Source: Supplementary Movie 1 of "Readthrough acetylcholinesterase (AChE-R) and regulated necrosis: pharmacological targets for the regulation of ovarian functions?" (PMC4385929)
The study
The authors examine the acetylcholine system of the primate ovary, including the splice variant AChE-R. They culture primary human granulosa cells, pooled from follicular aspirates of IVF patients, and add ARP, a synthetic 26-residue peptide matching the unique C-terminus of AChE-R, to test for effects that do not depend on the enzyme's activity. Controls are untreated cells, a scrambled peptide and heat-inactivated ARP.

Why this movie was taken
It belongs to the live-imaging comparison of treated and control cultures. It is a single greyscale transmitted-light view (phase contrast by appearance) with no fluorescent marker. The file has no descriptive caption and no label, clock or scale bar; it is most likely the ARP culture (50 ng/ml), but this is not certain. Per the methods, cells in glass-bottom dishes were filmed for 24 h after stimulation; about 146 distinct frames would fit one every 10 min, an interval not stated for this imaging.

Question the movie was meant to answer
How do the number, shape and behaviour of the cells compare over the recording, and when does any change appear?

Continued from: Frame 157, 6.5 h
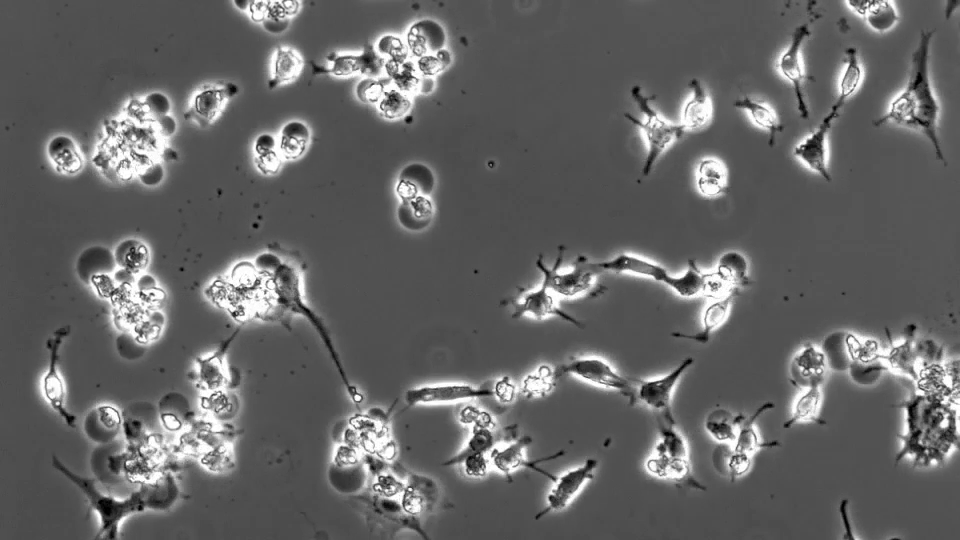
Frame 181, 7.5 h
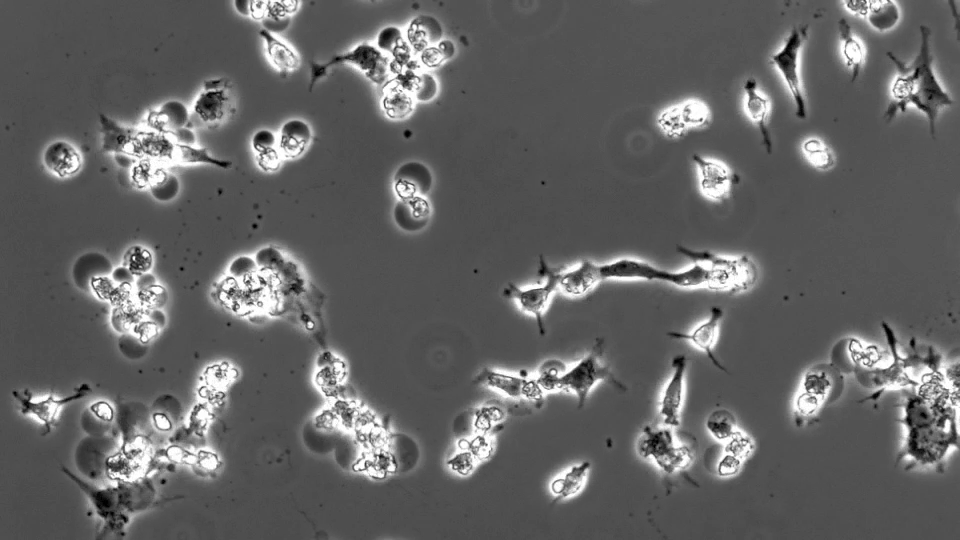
A surviving granulosa cell seems to be hauling collapsed neighbours together, so active traction, not only their own contraction, is reshaping the groups. The long process from the blistered mass near the lower central cluster shortens steadily while that cluster draws out toward it as a chain of blebbed bodies. The cluster's last spread cell is lost by 7.5 h, leaving several large blisters, so death there is now more likely.

The larger central network loses its right-hand link by 7.0 h, then shortens and joins the blebbed group below it. The upper-right pair, spread until 6.8 h, contracts into one refractile, blebbed body by 7.0 h and does not recover. The star beside it comes apart instead: most of its cells crawl off as separate spindles, while its lower cell blebs, briefly re-extends, then stays round and blebbed from 7.2 h. The central pair's blisters barely change, suggesting its swelling has levelled off in inert, probably dead, cells.

Blistered groups can still hold live cells: the upper-left cluster extends arms from about 6.8 h and spreads on both sides by 7.5 h. The two-lobed cell re-spreads as a single body, weakening both division and apoptotic fragmentation.

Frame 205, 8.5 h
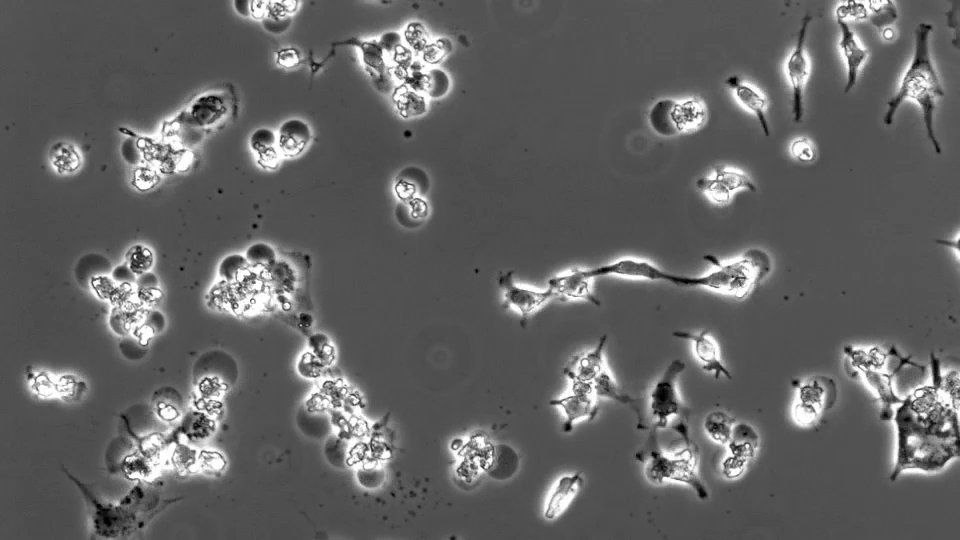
The granulosa cells are still being pulled apart while a shrinking set keeps remaking contacts. The spindle above the lower-right clump rounds up at 7.7 h, then links to the larger central network by 7.8 h and stretches between the network and the clump. That bridge thins and breaks by 8.3 h, yet the cell spreads again and holds its lower neighbour. This make-and-break cycle needs working actin, adhesions and contractility. The network draws into a compact group with short arms, while the blebbed mass that separated from it by 7.8 h gains a smooth blister.

Late losses continue. The lower-left star-shaped cell collapses into refractile lobes by 7.8 h, and the spindle beside the upper trio rounds abruptly by 8.2 h; either might recover. The contracted upper-right pair carries a large blister from 7.8 h, less than an hour after it collapsed, making its death more likely. The upper-left cluster withdraws its arms, so its earlier spreading was transient, although its granular neighbour flattens and joins it.

A right-hand cell spreads broadly, and the far upper-right cell elongates, so survival remains patchy.

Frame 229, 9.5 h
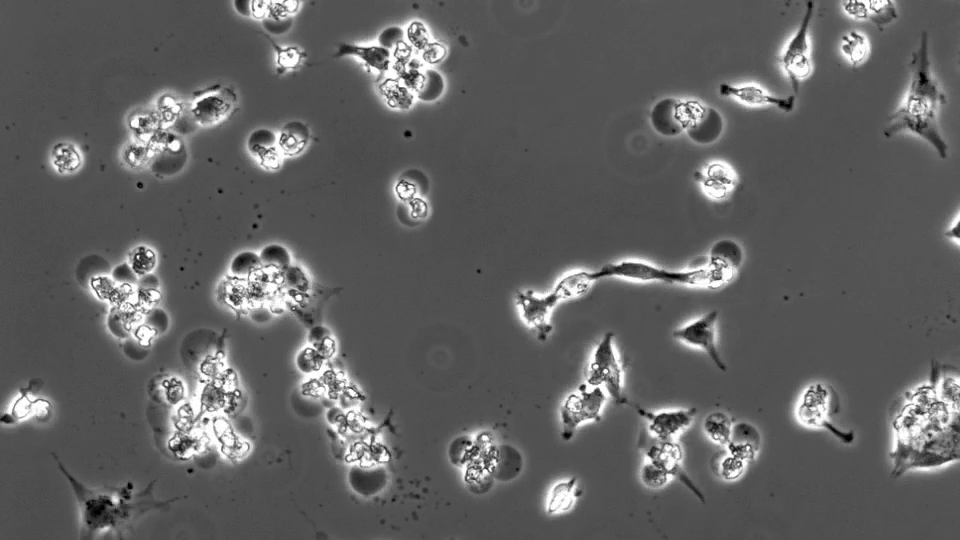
The granulosa cells now divide more sharply into inert groups and a motile minority that tows or rejoins others. The triangular left-hand cluster keeps almost every lobe and blister in place all hour, as expected if its cells are dead but have neither lysed nor detached. Just below it, the blistered lower-left cluster still holds an active cell: a dark cell body shifts within it and sends an arm past the large blister by 9.3 h. The flat, granular neighbour reaches this cluster at 9.0 h, then lets go by 9.5 h.

At upper right, a spindle from the dispersed star reaches the star's former lower cell, now round, by 8.7 h. It shortens by 9.2 h and draws the round cell up to its own body, which fits actomyosin traction through a renewed contact. On the right, a branched group draws onto the broad cell at about 9.3 h.

The collapsed upper-right pair gains a second blister, and the cell below it rounds up. Yet a blistered right-hand cell extends a process by 9.3 h, and the collapsed lower-left star puts out an arm by 9.5 h, so neither blistering nor collapse proves death.

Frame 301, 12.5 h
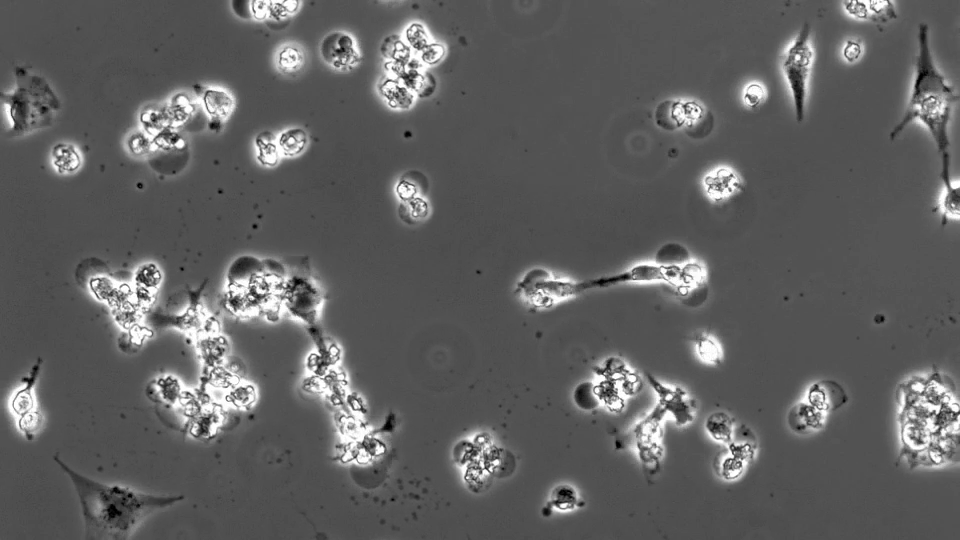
Late failure now follows a clearer order in individual granulosa cells: contraction and blebbing first, smooth swelling later. The pair beside the branched lower-right group still spreads and reconnects at 10.5 h, collapses into a blebbed mass by 11.0 h and shows a blister only by 12.5 h. The arm-bearing cell of the upper central cluster rounds by 11.0 h, separates by 12.0 h and then blisters.

One cell near the upper-right spindle runs the whole course: it retracts and blebs by 10.7 h, is a smooth, phase-dark sphere at 11.2 h, then loses about a third of its diameter between 11.3 and 11.5 h and stays a small remnant. The swollen membrane probably gave way, the clearest lysis-like event so far, and it favours regulated or secondary necrosis. Leakage may also explain why blisters shrink on several inert groups. A second former star cell rounds up by 11.5 h and shows a dark band at 12.2–12.3 h, either condensing contents or a mitotic plate.

Viable cells still re-form links: the branched group's upper cell moves off on a thin tether, then rejoins by 12.5 h. A cell from the blistered lower-left cluster bridges toward both neighbouring groups. The central chain shortens and its outer end rounds up, whereas the large flat lower-left cell stays spread.

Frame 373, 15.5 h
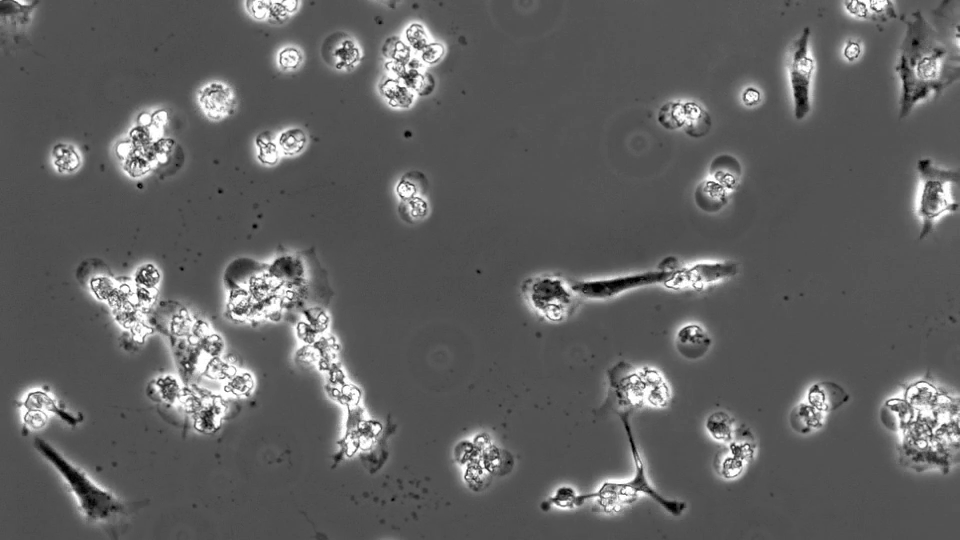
A motile granulosa cell is now towing a collapsed group. In the lower-right branched group, the upper cell spreads onto the neighbouring blistered mass by 13.5 h, while the lower cells move away on a tether. By 15.0 h the mass has shifted toward them, lost its large blister and carries a dark arm. Actomyosin traction by the attached cell best explains this; the blister probably leaked or ruptured. The lower cells reach the small round cell beside them by about 14.5 h, so adhesion and protrusion still work.

Two other cells repeat the collapse-then-swelling order. The lone refractile cell below the horizontal chain blebs by 13.0 h and has a smooth blister by 14.0 h, when the blebbed cell above the chain blisters too. The rounded former star cell ends differently: it blebs from 12.7 h, divides into no daughters and shrinks to a small, still body by 13.8 h without a lasting large blister, closer to classical apoptosis. More than one form of death may therefore be present, though none is marked.

Rounding can still reverse: the chain's left-end cell flattens again from 13.0 h. At upper left, one cell leaves its cluster by 14.0 h, then rounds and blebs. The large flat lower-left cell narrows into a spindle, probably by polarizing rather than collapsing.

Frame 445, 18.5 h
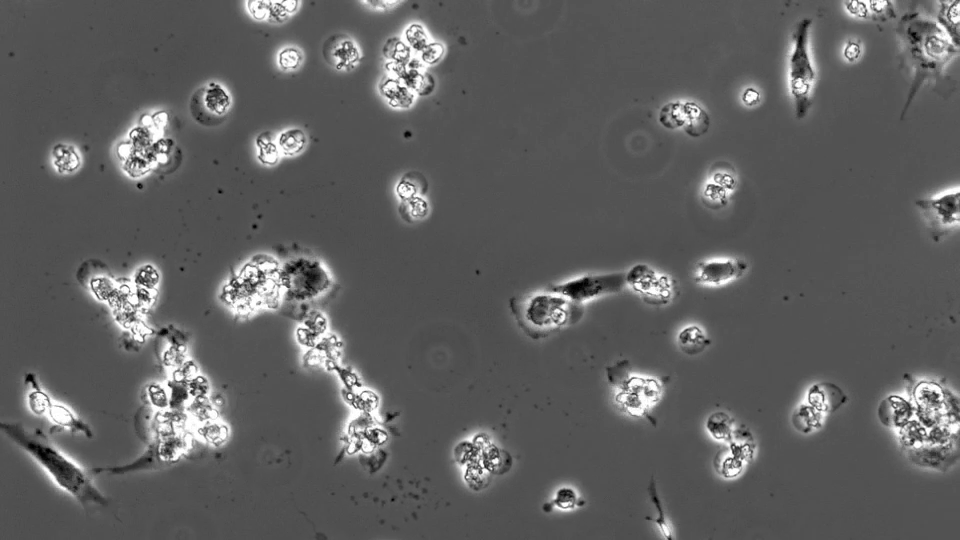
Surviving granulosa cells are still pulling on inert neighbours, but their links keep failing. From the blistered lower-left cluster, the embedded cell sends a thin process downward by 16.0 h, broadens it by 17.5 h, then swings it toward the large spindle by 18.5 h as the cluster narrows. Actin-driven protrusion followed by actomyosin traction fits that order. At lower right, the towing cell's tether thins from about 17.0 h and is gone by 18.0 h; the cell moves out of view, leaving the mass with short arms, so towing was temporary.

The horizontal chain shortens and sheds its right-hand cell by about 18.0 h, while its left-end cell stays flat and spreads a thin skirt by 18.5 h, so its earlier rounding was reversible.

The escaped upper-left cell briefly re-extends at 16.0 h, then rounds and blisters from 16.5 h, so late recovery can fail quickly. Blisters shrink on several inert groups, probably by leakage, but these bodies stay attached.

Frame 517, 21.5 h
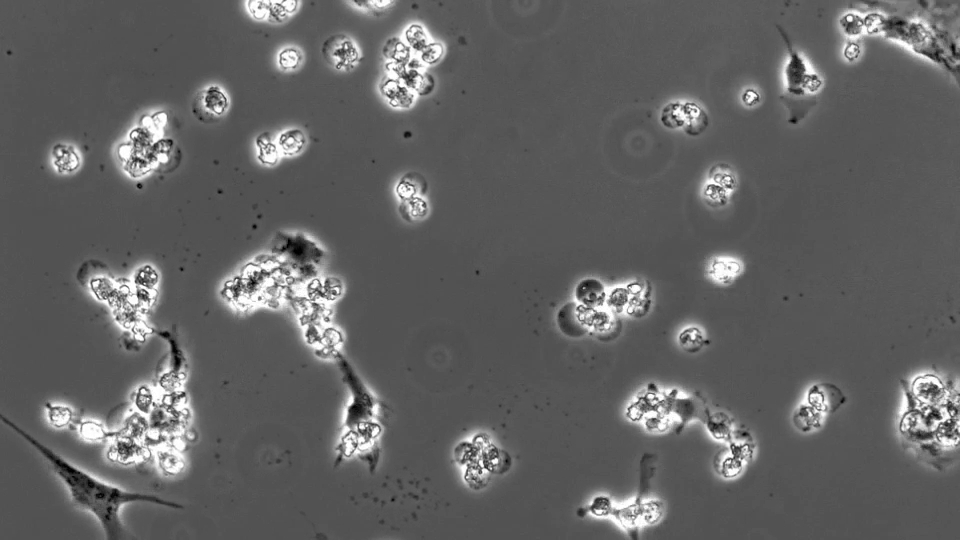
A few surviving granulosa cells are still building links, while one of the last spread groups fails in the familiar order. The horizontal chain holds its elongated middle cell until 20.0 h, contracts into a compact row by 20.5 h and carries a smooth blister by 21.0 h, so its left-end cell's earlier flattening was only a temporary recovery. Cortical contraction followed by loss of volume control still fits, with the death pathway unmarked. The cell it shed flattens from about 19.0 h, then becomes refractile by 21.5 h.

Other cells keep working actin and adhesions. The lower-left pair attaches to the blistered cluster by 19.5 h as that cluster's downward process withdraws, and the large spindle becomes three-armed. In the diagonal chain, a cell stretches between two blebbed parts from 19.5 h, probably under tension. The lower-right mass makes and breaks its bridge to the neighbouring group from about 19.2 h and holds it again at 21.5 h. A group re-enters from below by 20.5 h, reaches the small round cell with a process and is pressed against it by 21.0 h, another sign of traction. The upper-right spindle contracts at 21.0 h and then re-extends. Most blistered groups hardly change.

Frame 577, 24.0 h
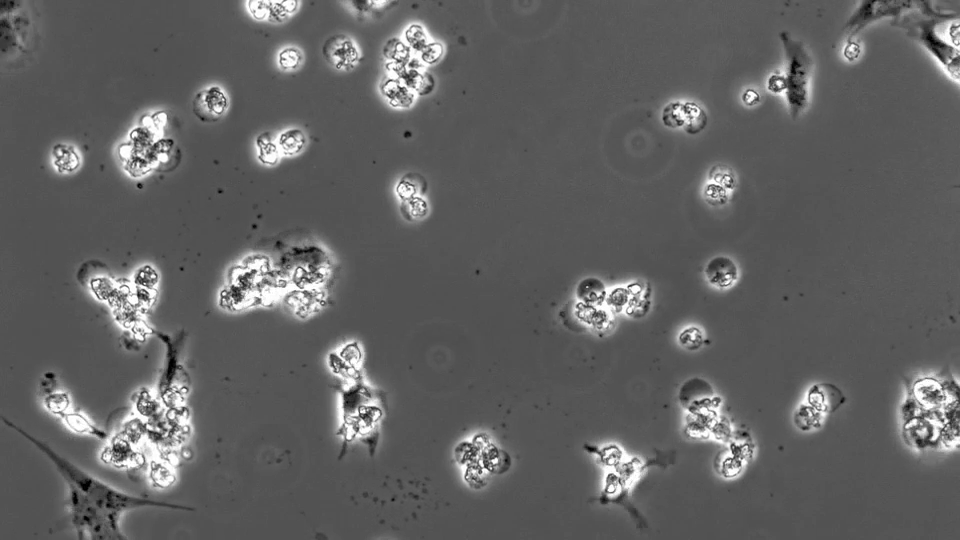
The granulosa cells are still dying one at a time at the end, in the same contraction-then-swelling order. The cell shed by the horizontal chain is refractile and blebbed at 21.9 h, then a smooth, dark-filled sphere at 22.0 h, so the swelling itself takes no more than about ten minutes, half an hour after the cell contracted. The lower-right mass spreads a broad sheet at 21.9 h, collapses by 22.7 h and carries a large blister by 23.3 h; its bridging was a last temporary recovery.

In the diagonal chain, the stretched cell parts from the upper cluster by 23.2 h, keeping one blebbed body, and both sides shorten, supporting tension. Survivors still control actin and adhesion: the upper-right spindle rounds abruptly at 23.5 h and is elongated again by 23.7 h, with a compact body still riding on it, and the bottom group extends three arms.

Overall, collapse began around 2–3 h and spread unevenly, leaving mostly attached, blebbed remnants. The morphology suggests apoptosis-like or regulated necrotic death, but linking it to ARP requires the controls and death markers.

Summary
Luteinizing granulosa cells hold a network together by adhesion, cell-cell contacts and actin-driven processes, all under actomyosin tension. At 0 h most cells were spread and linked, though some were already rounded or blebbed. Over the first 2 h they contracted and re-spread side by side. From about 2.3 h links broke, and by 3.2 h whole groups had collapsed into blebbed masses, probably because contraction outpaced weakening adhesion. The first smooth blister appeared at 2.2 h and blisters became common from 3.7 h, suggesting that fluid entered membrane detached from the cortex and that volume control was failing. The larger central network broke up around 6.5 h, and by 9.5 h inert groups stood among a motile minority that bridged to neighbours and sometimes appeared to tow them. Single cells kept failing until the end, often after a temporary recovery, and blisters shrank on many remnants. At 24 h mostly attached, blebbed bodies remained, with a few spread cells. This looks like death, but its pathway is unmarked.

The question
The movie shows when this culture changes. The area occupied by cells is level for 2 h, is about 5% below its early value at 2.5 h and a quarter below at 3.5 h, then falls more slowly to about half at 24 h. Shape changes per occupied area fall by about 40%. Network breakage is clear from about 2.3 h, group collapse by 3.2 h, widespread blistering by 5.5 h. At 24 h only a few cells are spread, at lower left and upper right, plus some arms on clusters. Total cell number stays uncertain, because remnants stay attached, clumps hide cells and some leave view.

Supplementary Movie 2 of the same study gives a comparison. There the occupied area stays within about 7% of its early value, and most cells become broad and flat, although one cluster carries a lasting blister and single cells round up. Filming does not collapse every culture, so simple phototoxicity is less likely if both were filmed alike. This fits a treated and a control culture, but neither file is labelled, each is one field, and the starting cells differ in size and density. In other work, added ARP increased necroptosis in human granulosa cells, which also die this way, and by apoptosis, without it [PMC6629826]. The contrast here agrees with that but cannot prove it.

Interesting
First, several cells collapsed and blebbed before swelling, by about half an hour in some and over an hour in others. One then shrank abruptly between 11.3 and 11.5 h, as if its membrane gave way; another shrank to a small body without a lasting blister. I am fairly confident of the order, not the pathway: regulated necrosis, apoptosis with secondary necrosis, or a mixture. Ballooning and bursting are described for necroptotic granulosa cells [PMC6629826], and necrostatin-1 inhibits that death in culture [PMC5906600]. Annexin V, propidium iodide and caspase reporters during imaging, with zVAD or necrostatin-1, would help separate them.

Second, a minority resisted, including the large flat lower-left cell and the upper-right spindle, which drew in a rounded former neighbour at 9 h and still carried a compact body at 24 h. They may be less sensitive granulosa cells or contaminating stromal cells or macrophages; I cannot tell which. Staining the same cells for FOXL2, CD45 and stromal markers would test this.

Third, breakage and neighbouring collapse often coincided, and survivors seemed to tow remnants. Mechanical tension may help spread detachment; moderate confidence for traction, low for transmitted death. Low-dose blebbistatin, traction-force microscopy and sparse plating, each scored for detachment and death separately, would test it.

